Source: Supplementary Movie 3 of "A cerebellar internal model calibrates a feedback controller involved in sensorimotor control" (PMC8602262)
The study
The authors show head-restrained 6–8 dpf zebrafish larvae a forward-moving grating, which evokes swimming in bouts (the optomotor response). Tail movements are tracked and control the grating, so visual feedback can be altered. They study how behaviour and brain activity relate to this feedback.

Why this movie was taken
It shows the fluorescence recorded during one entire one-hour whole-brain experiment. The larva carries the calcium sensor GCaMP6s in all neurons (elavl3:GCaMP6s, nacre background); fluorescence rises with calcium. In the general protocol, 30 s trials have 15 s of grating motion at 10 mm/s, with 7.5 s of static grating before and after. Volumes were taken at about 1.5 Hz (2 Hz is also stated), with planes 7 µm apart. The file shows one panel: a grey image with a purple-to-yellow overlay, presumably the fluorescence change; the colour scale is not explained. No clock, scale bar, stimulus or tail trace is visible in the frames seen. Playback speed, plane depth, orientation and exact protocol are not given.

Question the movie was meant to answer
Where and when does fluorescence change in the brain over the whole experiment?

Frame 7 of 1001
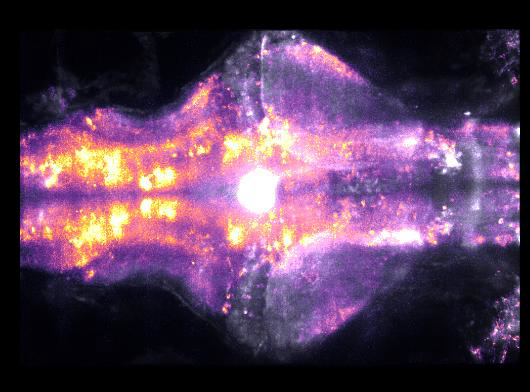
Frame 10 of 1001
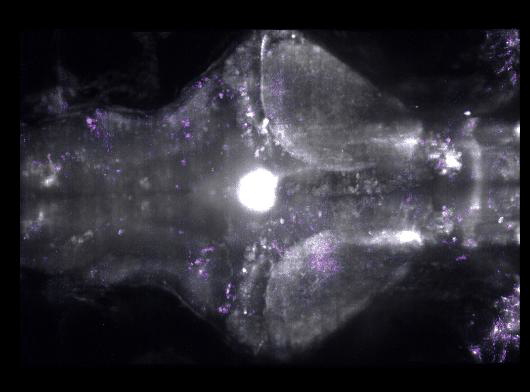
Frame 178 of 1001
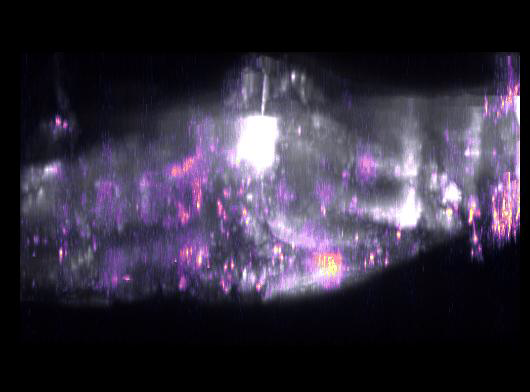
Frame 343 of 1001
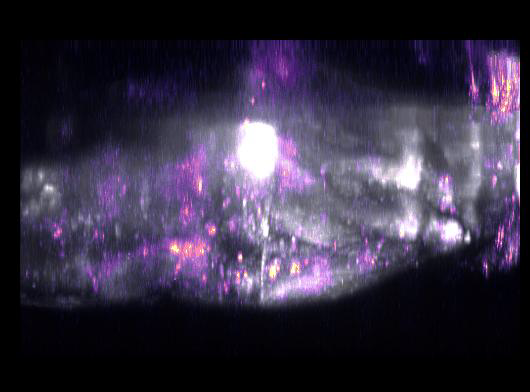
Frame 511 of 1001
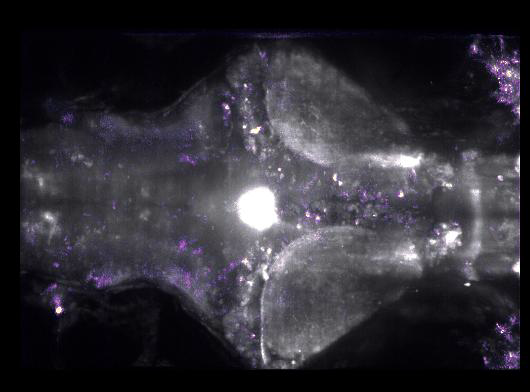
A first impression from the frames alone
A one-sided lateral hindbrain flare recurs at two matching sites about half an hour apart. Seen: at frame 86 two bright foci sit along one lateral hindbrain margin while the medial motor clusters are quiet. At frame 600 two weaker foci appear at nearly the same rostrocaudal positions on the opposite side of the picture. The view has rotated by roughly half a turn, so this is probably the same side of the fish. Both frames fall in predicted static phases. The regular motor bursts are mostly bilateral, so a one-sided event is a different kind of activity. Inference: it could be a cerebellar or octavolateral assembly, a spontaneous one-sided turn or postural attempt, or sensory input from one side. The earlier notes treat the lateral margins as paired.

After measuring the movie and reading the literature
A two-sided hindbrain glow mistaken for one-sided
In one larval zebrafish, two hindbrain spots that seemed to flare on one side only turn out to be half of a mirror-image pair that usually glows together, on the side that is brighter even at rest, with only a small left-right difference left over.

The claim was that two spots along one side of the hindbrain flared at frame 86 and again at frame 600, a one-sided activity distinct from the two-sided swim bursts. The decisive test, alignment with tail and eye movement, cannot be run: the movie carries neither.

What is seen in this one fish: the spots are real and on the same side of the fish. Flipping a frame reproduces the frame 500 later at r = 0.99 in 4 of 4 pairs, and the tissue does not shift.

They are not one-sided. Back-projecting the quiet frames gives two near-mirror pairs in the dorsolateral hindbrain, and the partners are lit in frames 83-85: 83 against 82 rostrally at 83, 78 against 57 caudally at 85. Among 124 static-phase frames, the side ratio of frame 85 is at percentiles 35 and 67, and that of 601 at 53 and 80. Nor are they isolated: a rostral focus is lit in 92 of 124 frames, on both sides in 62.

One side is usually stronger. Strong imbalance favours it in 8 (rostral) and 16 (caudal) of 124 frames and the other side in none, though mild reversals occur in about a quarter. The resting grey image is brighter on that side in 6 of 6 comparisons, by about 1.3x. The bias does not reverse with viewing angle. Uneven illumination from the single lateral beam is my inferred, untested cause; roll or expression could do the same. Movie 2 is also brighter on its left while both margins rise together, r = 0.995.

One result speaks against a purely optical account. The rostral and caudal side ratios fluctuate together (rho 0.44, against 0.17 for 95% of time shifts) and still do after controlling for overall and medial signal (0.39). After removing slow drift, 13 of 124 frames lean to this side at both foci and 14 to the other. Frame 601 is one of the 13; frame 85 is not. A small lateral component therefore probably exists, perhaps from turning, but it does not make these two moments a matching one-sided pair. I put the two-sided explanation at about 80%.

The source maps hindbrain motor activity on both sides; its Purkinje figure concerns other fish. The nearest other paper opened, PMC6134141, reports paired regions in the widest hindbrain during optomotor imaging. Nothing new is established. A slow rise and fall of the between-swim glow is only a lead for the raw data.

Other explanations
1. A genuine one-sided event behind at least one of the two frames, about 12%. For: 601 leans to this side at both foci (detrended log2 0.45 and 0.24), within a significant rostral-caudal side covariation. Against: 85 shows no excess (-0.07 and 0.00), so the pair does not recur as a one-sided event; partners are lit; 14 of 124 frames lean the other way, so this side is not special.
2. Edge-on viewing. Predicted a reversal of the bias; none found (rostral 1.14 v 1.29, caudal 1.41 v 1.38). Rejected as main cause.
3. Calcium decay after a bout. Plausible for 601, which follows the burst at 599. Not enough in general: rostral quiet-phase means stay 53-59 while medial ones are 20-25.
4. Tissue movement. Rejected.
5. ARTR turning activity (PMC4841782). Could supply the small side component, since the medial side ratio correlates with it (0.40 rostral, 0.28 caudal), but the foci themselves lie at the lateral margin and are usually two-sided. Untested without tail data.

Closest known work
Nearest: PMC6134141 (opened, passages): in the same kind of optomotor imaging, large bilaterally paired oval regions in the widest hindbrain are active and prolonged during motion, and some cerebellar cells are active at rest but suppressed by motion. Same: bilateral, widest hindbrain. Differs: our foci are judged from a projection, not registered, and rise with swimming. 
PMC8602262 (source, opened in parts): same territory mapped as motor-related on both sides.
PMC4841782 (opened, passages): ARTR, truly lateralised and alternating; different place.
PMC12889612 (opened, passages): lateral medulla oblongata tied to passivity and anticorrelated with vigour; ours is higher in swim frames.
PMC5701187 (opened, passages): optokinetic granule cells; eminentia granularis left for future work.
PMC11255392 (opened; no match for my search words).
Left as new: nothing established.

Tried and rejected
Edge-on viewing as cause of the bias: predicted reversal absent. Tissue shift: none. Pure post-bout decay: quiet-phase level flat. My first statement that the bias never reverses was too strong: only strong imbalance is confined to one side. My first percentile set (g<27) excluded frames 83 and 85 themselves; replaced by the 124-frame set. Scripts 17 and 34 failed and were rerun (19, 38). A guessed PMC id led to an unrelated article.

